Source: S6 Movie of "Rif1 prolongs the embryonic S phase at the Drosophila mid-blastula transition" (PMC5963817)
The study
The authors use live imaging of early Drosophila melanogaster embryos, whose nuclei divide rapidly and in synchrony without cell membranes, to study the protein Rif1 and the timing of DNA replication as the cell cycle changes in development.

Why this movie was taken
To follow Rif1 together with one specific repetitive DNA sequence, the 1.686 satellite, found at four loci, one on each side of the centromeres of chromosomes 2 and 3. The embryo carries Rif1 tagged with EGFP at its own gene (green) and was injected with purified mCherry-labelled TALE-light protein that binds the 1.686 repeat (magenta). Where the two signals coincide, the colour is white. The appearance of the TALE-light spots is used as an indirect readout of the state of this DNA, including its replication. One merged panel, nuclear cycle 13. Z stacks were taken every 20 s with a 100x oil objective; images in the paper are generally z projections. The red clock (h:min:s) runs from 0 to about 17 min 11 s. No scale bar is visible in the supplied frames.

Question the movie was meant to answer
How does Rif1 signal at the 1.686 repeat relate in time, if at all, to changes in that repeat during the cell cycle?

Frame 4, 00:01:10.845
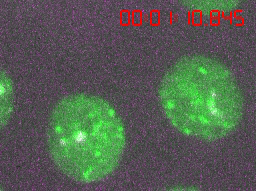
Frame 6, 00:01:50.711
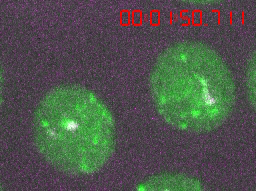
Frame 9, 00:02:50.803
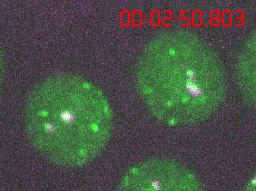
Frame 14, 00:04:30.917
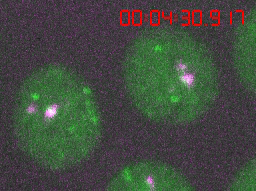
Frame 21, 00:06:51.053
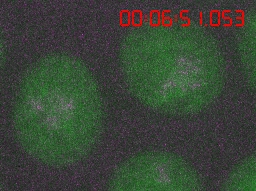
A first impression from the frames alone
The locus that loses Rif1 first does not loosen first. Seen: the weaker locus has little Rif1 by about 4:30 yet stays a compact TALE-light spot at 4:50 and 5:30, becoming diffuse only at 5:50. The strong locus still has a Rif1 core at 4:50, but is already stretched at 5:30. Inference: the delay from Rif1 loss to opening differs between loci, so local Rif1 release may be permissive rather than the trigger; a second limiting step (kinase level, origin number, array size) may set opening. Caveat: the weak locus has little signal, so its Rif1 loss time and its loosening are both less certain.

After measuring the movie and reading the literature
Weak locus not seen to lose Rif1 first
In 2 of 2 nuclei where a faint and a bright copy of a DNA repeat could be compared, the faint copy did not measurably lose the replication-delaying protein Rif1 before the bright one, so the movie gives no evidence that copies differ in the delay between losing Rif1 and loosening.

What could not be tested comes first. Whether locus size, origin number or kinase level sets opening needs raw stacks, many nuclei and a PCNA channel. No other movie carries the 1.686 probe. Equal delays are not shown either: the weak-minus-strong difference is -21 s with a 95% range of -74 to +23 s, and about +/-75 s by other metrics.

The first reader saw a weak 1.686 locus lose Rif1 by about 4:30 yet stay compact until 5:50, while the strong locus kept Rif1 to 4:50 and stretched by 5:30. The images suggest this by eye. Two parts hold: the weak spot is compact at 4:50 and diffuse at 5:50, and the strong one has Rif1 at 4:50 and is stretched at 5:30.

The key part does not hold. The weak locus dips at 4:30 but is back to its earlier level at 4:50 and above background at 5:11. Its half-loss of Rif1 is 321, 309 or 304 s by three metrics, against 305, 296 and 302 s for the strong locus. In the right nucleus the weaker lobe is not earlier either, so 2 of 2 pairs fail to show the order. The weak spot has also begun to loosen at 5:30, with its peak at 0.76 of start, as at the strong locus. Half-loss of TALE peak falls within one frame at 4 of 4 fitted loci (330-343 s).

Several results go the other way. The bottom nucleus's weak locus, cut by the frame edge, loses Rif1 at 257 s by the disc metric, 47 s before the central strong locus; two other metrics give 9-13 s with ranges across zero. The weak locus is noisy (22% per frame), only at the 91st percentile by peak at 5:11, and one rotated control position is as green as it is. Early on, in frames 4-8, the two loci have similar Rif1, so the weak locus was not always dimmer. Crosstalk is small (mostly 0-3%, one spot 6%).

The likeliest account, inferred, is that the dimmer locus looks empty sooner. What remains is what the authors report: Rif1 leaves at 4:50, the repeat loosens at 5:30, and 1.686 foci replicate together (Fig 2C). Figs 1, 3, 8, S1 and S2 add no per-locus timing. The permissive idea is in the later hub paper. Nothing new is established.

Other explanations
1. Real early release with delayed opening at the weak locus (about 10%). For: 4:30 dip; F half-loss 257 s by the disc metric. Against: A at 4:50-5:11, D, two other metrics for F, and a simulation in which a loss at 258 s would rarely be fitted at 298 s or later (0.5%).

2. Reverse order, strong locus earlier with a longer delay (about 8%). For: A-B delay difference -21, -17, -7 s. Against: all three intervals span zero; B saturates in TALE.

3. A's green is partly unrelated Rif1 overlapping in projection, so its release time is uninformative (about 7%). For: rotated control 0.20-0.80, peak rank only 0.87-0.94 before release. Against: clean mirror positions, disc excess at the 93rd-100th percentile in frames 9-16, low crosstalk. Needs raw z stacks, which are not available.

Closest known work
PMC5963817 (opened, source): nearest. Same: Rif1 leaves 1.686 within about a minute before it opens, and the foci replicate together. Differs: no per-locus comparison.

PMC9245680 (opened, passages): Rif1-PP1 hubs disperse at different times before replication, and their collapse creates a 'permissive environment' for kinase-induced firing. This already contains the permissive idea. Differs: cycle 14 and no 1.686 TALE data in the passages read.

PMC3977024, PMC4782051: tried, not available. PMC7349278, PMC10387115: search hits, not opened.

Left as new: nothing established; only a loose limit on the delay difference in one nucleus.

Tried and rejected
Rif1 by disc, peak and TALE-weighted metrics. Crosstalk on Rif1-free frames. Mirror positions clean; rotated positions not all clean. Second weak/strong pair, D and C. Fits with residual-based noise, which widened my first intervals. Longer delay in other nuclei: metric-dependent, not kept. S2: overview only, no 1.686 marker.

